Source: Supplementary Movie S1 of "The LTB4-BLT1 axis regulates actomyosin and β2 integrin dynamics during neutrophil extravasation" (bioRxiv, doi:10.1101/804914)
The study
The authors inject heat-killed E. coli bioparticles (BPs) into the hind footpad of anaesthetised mice as an inflammation model, image neutrophils in and around the vessels by intravital two-photon microscopy, and test the role of the lipid signal LTB4 and its receptor BLT1.

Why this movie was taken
It is part of setting up the model and imaging conditions, before any test of LTB4. The mouse is LyzM-GFP, which expresses GFP in myeloid cells, used here to follow neutrophils (green). Vessels are labelled with anti-CD31 antibody (blue). Left panel: footpad injected with saline (control). Middle panel: other footpad, injected with E. coli BPs. Right panel: close-up of the dashed box in the middle panel. Each frame is a maximum projection of a z-stack. Imaging is at about 1 h after injection and lasts about 20 min; printed clocks (min:sec) run from 0:00 to 21:22 (saline) and 18:39 (E. coli BPs). Scale bar 50 µm.

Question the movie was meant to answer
Where are the green cells relative to the vessels in each footpad, and how do their number, position and movement compare over time?

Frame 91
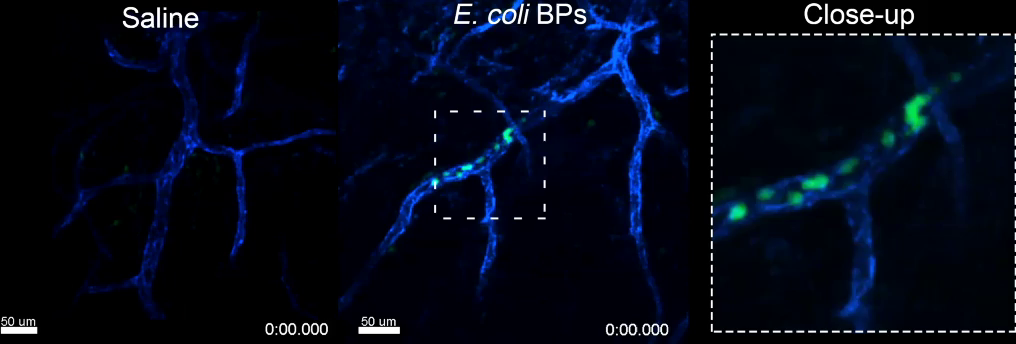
The footpad's small vessels, outlined by anti-CD31 on their endothelium, are the route by which neutrophils reach inflamed skin. From other work, resident cells that sense bacterial products release cytokines and lipids such as LTB4. The endothelium then displays selectins and ICAM-1, and passing neutrophils roll, arrest through β2 integrins, crawl and finally cross the wall, mostly in postcapillary venules. Heat-killed E. coli supply the microbial signals without live infection, and the saline foot shows how much needle injury alone recruits. The movie tests whether this model captures recruitment, before LTB4–BLT1 is examined.

About an hour after injection, the E. coli foot already holds neutrophils inside a vessel: a row of bright LyzM-GFP cells follows one segment past a side branch, ending in a larger curved mass that is probably several cells packed together. The neighbouring branches and surrounding tissue are nearly empty, so recruitment is local and most cells have not left the blood. The saline vessels carry almost no bright cells, only faint scattered signal. The compact cell outlines suggest slow or arrested cells, since fast-flowing ones would rarely be captured this clearly, but one frame cannot separate rolling, adhesion and crawling. The projection also cannot prove that every cell lies within the lumen.

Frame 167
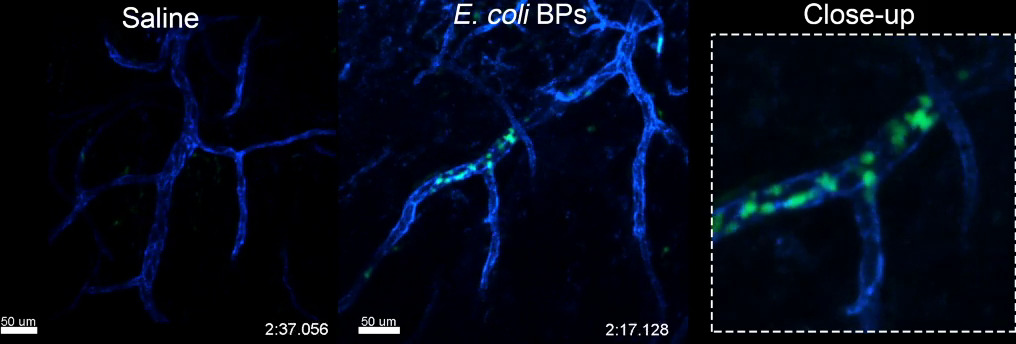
Neutrophils are being held in the inflamed segment while more join them, so adhesion there outpaces release. The packed mass past the side branch stays put for over two minutes, only changing outline, and a bright cell on the other side of the junction barely shifts. That persistence favours firm arrest or very slow crawling over rolling, probably through β2 integrins binding ICAM-1. Between about 1:26 and 1:49, bright cells appear at the mouth of the side branch and are still there at 2:17, while the row beyond it becomes more crowded. Their route in is not resolved. Retention is not confined to this segment: from about 1:54 an elongated cell lodges in a narrow vessel beyond the far fork and stays, probably squeezed in a capillary. Most bright cells in this foot's other larger vessels appear only briefly.

The saline vessels are not devoid of neutrophils, as the first frame suggested. From 0:32 bright cells enter one end of the main vessel and advance along it in the same direction, one apparently covering about 140 µm by 0:52, or 7 µm/s. That is rolling without lasting arrest. Leukocytes roll at about 7 µm/s in LPS-treated mesenteric vessels and 60 µm/s in unstimulated ones (PMC3919751), so this endothelium may be mildly activated by needle or handling. No cell clearly crosses the wall in either foot.

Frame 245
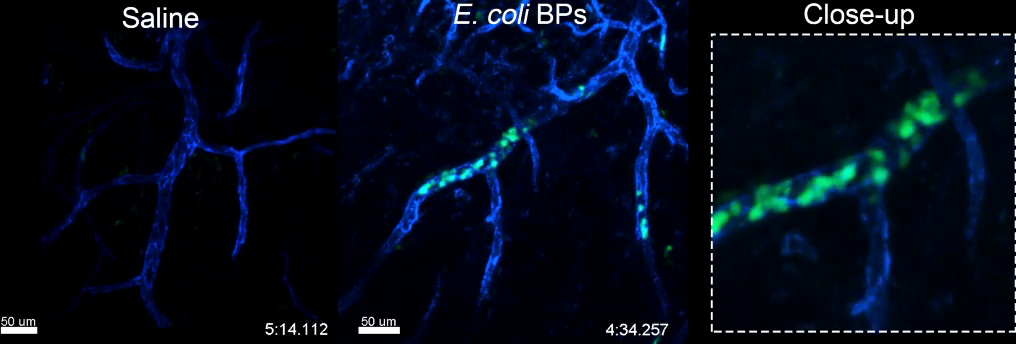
Neutrophil capture in the E. coli foot is still outpacing release, and it is spreading to another of the larger vessels. In the first segment, newly held cells fill the gaps between those already attached, so separate cells merge into almost continuous clumps along the wall. The two cells at the side-branch mouth hardly move throughout, which supports firm arrest, while the branch itself stays almost empty. More cells also collect beyond the packed mass, where the thin vessel crosses.

A separate, nearly parallel vessel holds its first cell from about 2:45 and a second by 2:57, growing into a short row that is brighter at 4:34. Its endothelium has probably become adhesive too; neutrophil-derived signals or slowed flow around packed cells could add to capture, but the movie cannot distinguish these.

Saline neutrophils are delivered as well but keep moving. One can be followed along most of the main vessel from 2:56 to 3:36, about 270 µm at a mean of 7 µm/s, and others pass between 4:15 and 4:28. Rolling contact without arrest is therefore the saline state. The E. coli cells remain largely within the CD31 outlines, with no clear exit into tissue.

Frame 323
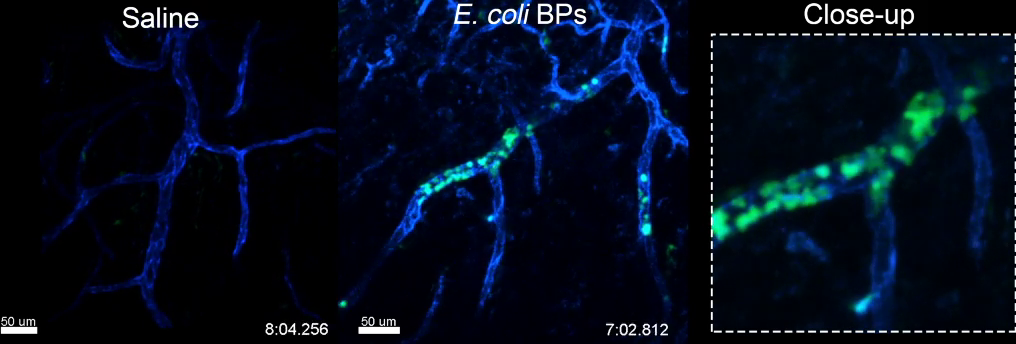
Neutrophils in the E. coli foot are now mostly held and rearranging along the endothelium, with capture spreading to new sites. One bright cell near the junction keeps its place for over two minutes, as firm arrest would predict, while the clump beside it loosens and a gap opens, into which a round cell settles by 6:34. By 7:02 much of this segment holds two rows along opposite walls with a darker strip between, consistent with wall-attached cells rather than a solid plug.

From about 5:25, the neutrophil at the side-branch mouth, nearly immobile until now, stretches into the branch. It is probably crawling, which also depends on integrins. Another cell lodges from about 6:11 in a small vessel that joins the branch farther down, and cells persist beside the crossing vessel and farther along the main one.

Saline neutrophils again roll through without stopping: one covers about 100 µm of the main vessel between 5:53 and 6:13, and more pass between 6:52 and 7:11. Sustained retention, not mere delivery, therefore distinguishes the inflamed foot. Clear exit into tissue is still not visible.

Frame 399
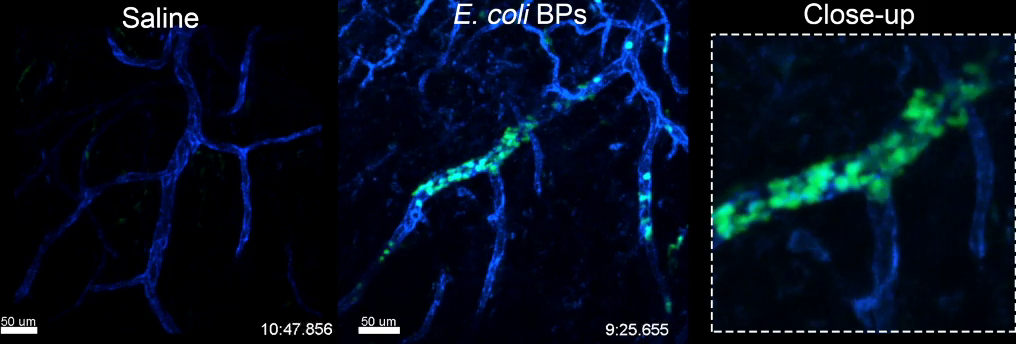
Neutrophils in the E. coli foot keep accumulating on the inflamed endothelium, turning the two wall-attached rows into a nearly continuous cover. A cell joins the bright one beside the junction by 7:31 and stays. From about 8:39 dimmer cells fill the gap between the junction and the packed mass, and by 9:25 a bright clump bridges the strip between the rows. This packing could slow local flow and help trap more cells, though flow is not measured.

Attachment around the side branch is weaker. The cell lodged in its small joining vessel since 6:11 is gone by 7:54; signal appears nearer the branch mouth at about that time and is lost by 8:11, as if flow carried the cell toward the main vessel. The cell at the branch mouth reaches in until 7:31, then draws back into a compact shape, so it was probing rather than migrating down the branch as I suggested.

Neutrophils persist in the parallel vessel, and one is held from about 8:05 at the fork where that vessel meets the segment. Bright cells moving between views generally head toward this fork, so it lies downstream and the two vessels drain together like venules. Single saline cells roll along the main vessel from 8:50 to 9:03 and from 10:21 to 10:34. Sparse signal beside the parallel vessel lies outside clear CD31 outlines, but no exit is seen.

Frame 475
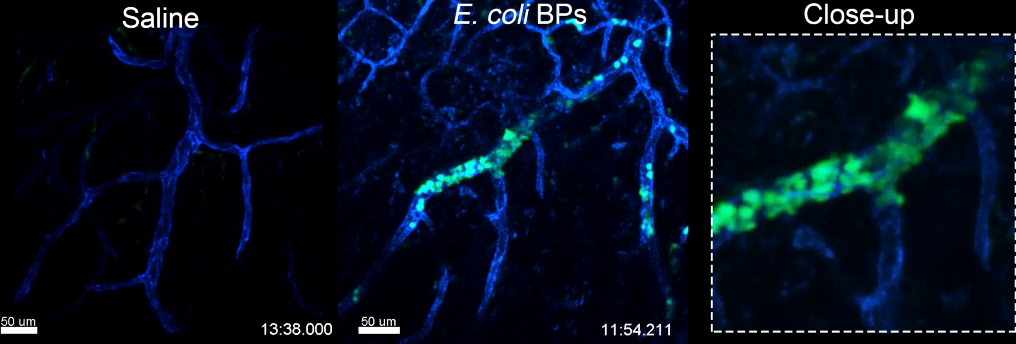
Capture in the E. coli foot still exceeds loss, and new neutrophils can be followed from rolling to arrest. Before the side-branch junction, the area covered by neutrophils grows by about 30% between 9:25 and 11:54, even as the clump bridging the rows loosens into separate cells by about 11:25. Beyond the junction coverage changes little. Cells therefore shift within the packing while more are added.

The additions come along the flow from the segment's far end. Between 9:25 and 9:37 neutrophils travel up this inlet, and one stays beside a cell already held there. Another moves about 40 µm between 11:42 and 11:48, a rolling speed like that in saline, then keeps its place to 11:54, making a short string. The abrupt stop fits integrin activation on inflamed endothelium. Cells also gather at the downstream fork, and the parallel vessel keeps its cells.

At the side-branch mouth, a neutrophil again reaches into the branch from 9:54 and is still there at 11:54, now with a projection toward one wall, fitting integrin-dependent crawling. The mass past the junction becomes compact and angular, jutting at the vessel edge by 11:54. That could be active spreading or an early crossing attempt; a faint vessel entering view suggests slight focal drift, so I would not call it exit. In saline, single cells pass at 11:20 and 12:45 to 12:52.

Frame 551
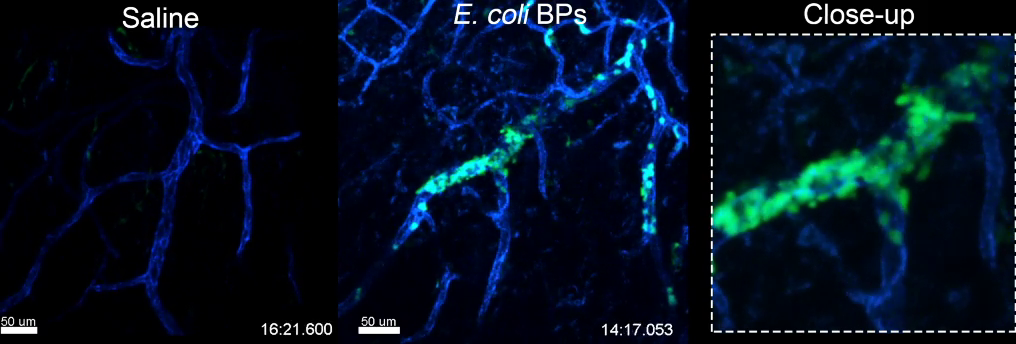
Neutrophils in the E. coli foot are probably starting to engage the vessel wall for exit, not only holding on inside. The mass past the junction, compact at 11:54, breaks into lobes from 13:02. By 14:17 it extends a projection outward on one side, while the cell process already pointing toward the thin crossing vessel lengthens and small bumps roughen the edge of the crowded segment. A small elongated piece near the opposite edge, visible from about 13:25, now looks slightly apart from the row. Almost no neutrophil signal lay more than 3 µm beyond the earlier vessel outline before about 12:30; by 14:17 it reaches about 7 µm. Growth in different directions, with sideways drift compensated, strengthens the crossing reading, although focus still shifts and the projection cannot prove a breach. No cell has moved away into tissue.

The side branch now holds cells too: one appears at 13:02, more signal joins by 13:25 and it remains at 14:17, while the cell at the mouth lengthens along the wall. Capture also spreads at the downstream fork, where several cells now form a cluster, and along the upper part of the parallel vessel. Saline neutrophils still roll through, as between 14:17 and 14:43 and at 15:22 to 15:29, without staying.

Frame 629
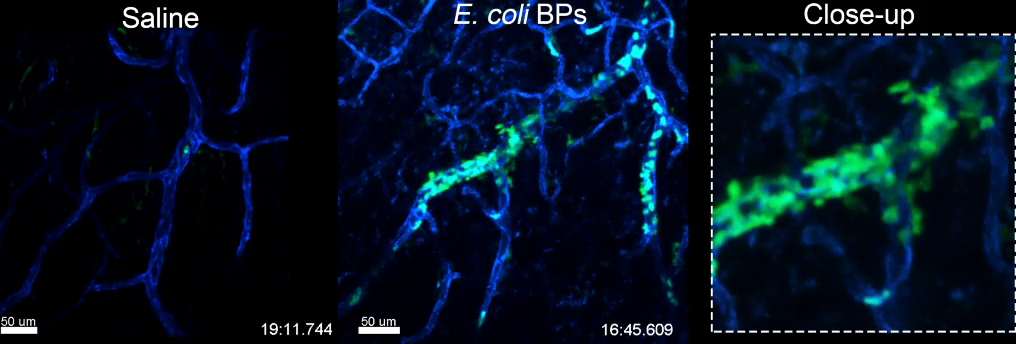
Neutrophils in the E. coli foot are now probably leaving the vessel, the step after arrest and crawling. Lobes on the packed mass pull free by 15:08 as two elongated pieces outside the CD31 outline, and they stay beside the wall. By 16:45 the mass narrows and extends a fresh projection toward them, as if others are using the same exit site. On the opposite side, the slender cell lies clearly apart from 15:08, and from about 15:50 a dim cell appears outside the crowded segment near the branch. This makes transmigration much more likely than drift, although a projection could still hide an out-of-focus vessel.

The cell at the side-branch mouth stretches along the outer face of the branch wall, so it was probably crossing or already outside rather than crawling into the lumen as I suggested. In the small vessel joining the branch, a cell arriving around 14:30 to 15:00 creeps toward the branch at a few µm per minute, consistent with intraluminal crawling and more than a hundredfold slower than rolling.

Capture now continues mainly elsewhere. Coverage of the crowded segment levels off after about 14:50, while the parallel vessel gains about 40% between 14:17 and 16:51 and the downstream fork packs with cells. In saline, cells enter at 17:07 and others pass until 17:33, none staying.

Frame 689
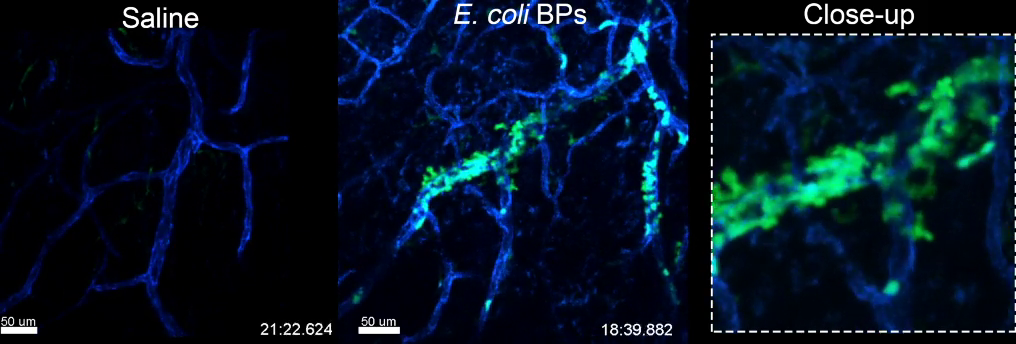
Neutrophils in the E. coli foot are now probably crossing the wall along much of the crowded segment, not only at one exit site. Its edge becomes strongly fringed with rounded lobes, most clearly from about 17:59, while the CD31 outline near the junction becomes more exposed. Cells moving from inner to outer wall would explain both, although some may have detached into the blood.

The neutrophil on the side-branch wall gives the clearest support: by 18:17 it sends a protrusion away from the vessel, and by 18:39 it is branched, like a cell beginning to explore tissue. The dim slender cell outside the junction also spreads into a branched shape. Of the two pieces outside the mass, only one elongated cell is distinct by 17:42; the other has joined it or been lost, so they may have been parts of one cell. A cell on the parallel vessel also reaches outward by 18:05. Signal outside the original outline extends only about 15 µm, so most cells remain beside the vessel, perhaps slowed by basement membrane and pericytes.

In the small vessel joining the branch, the crawling cell creeps around the bend and rounds up. Arrival continues too, with an elongated cell appearing at about 18:28, probably in a thin vessel that meets the crossing vessel. Saline neutrophils pass at 19:24 to 19:37 and 20:10 to 20:43, and none is retained.

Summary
Inflamed endothelium takes neutrophils from the blood in steps: capture, integrin-dependent arrest, crawling and exit. The E. coli foot shows much of this sequence, though the molecules are inferred from other work. At 0:00 LyzM-GFP neutrophils already line one vessel segment. Through 4:34 they are held and joined by others, and a nearly parallel vessel also begins to retain cells. By 7:02 they form two rows along opposite walls, and by 9:25 a nearly continuous cover. From 9:25 to 11:54 cells rolling in from the segment's inlet stop and stay, and its coverage before the junction grows by about 30%. From 13:02 the packed mass extends lobes, and by 15:08 some cells probably lie outside the CD31 outline. After about 14:50 segment coverage levels off, while the parallel vessel and the downstream fork keep filling. By 18:39 the segment is fringed with lobes and a branched cell stands off the side-branch wall. In the saline foot, neutrophils repeatedly roll along the main vessel, with trackable passages averaging about 5 to 7 µm/s, and none is retained.

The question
In saline, neutrophils are few and stay within vessels. A bright cell is present at only about 40% of time points, and no place stays occupied for more than two consecutive ones (13 s). In the E. coli foot they are numerous and retained, often for minutes, largely within vessels until about 12:00. Signal beyond the original vessel outline then appears, reaching about 7 µm by 14:17 and 15 µm by 18:39. Number and retention are answered clearly, rolling versus arrest fairly well, and exit only partly, because a projection cannot prove that a cell has crossed. Focus shifts bring new vessels into view, time steps of about 6 s miss faster cells, and a short saline row may be one cell caught at several depths. The close-up runs roughly 17 s ahead of the clocked panel, so its event times carry that error. It shows one field per foot.

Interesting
1. Saline neutrophils roll slowly without stopping, while the inflamed foot turns similar rolling into arrest. Their speed is close to that in LPS-treated mesenteric vessels (PMC3919751), so the difference may lie in the arrest signal rather than in selectin capture. I am confident of the behaviour, not of the cause. Staining P-selectin and ICAM-1, with flow measured in both feet and integrin or chemoattractant-receptor blockade, would test this.

2. New cells often settle beside held ones, and the mass past the junction sends out several lobes close together from 13:02. Held cells might promote capture, and one site might serve several exits; in mouse cremaster, successive neutrophils can leave through shared hotspots (PMC6456621). I am moderately sure of the clustering, but not of shared exit. Faster three-dimensional tracking against simulated random arrest, with junction and basement membrane labels, would test both.

3. Probable exiting cells mostly stay within about 15 µm of the vessel through 18:39. Basement membrane or pericytes may hold them, or tissue guidance may be weak at this stage; in cremaster, neutrophils can stay between endothelium and basement membrane for over 20 min (PMC6456621). I have low confidence, because the late exits leave little time to watch. Longer imaging with laminin and pericyte labels, and a lumen dye to confirm exit, would help.

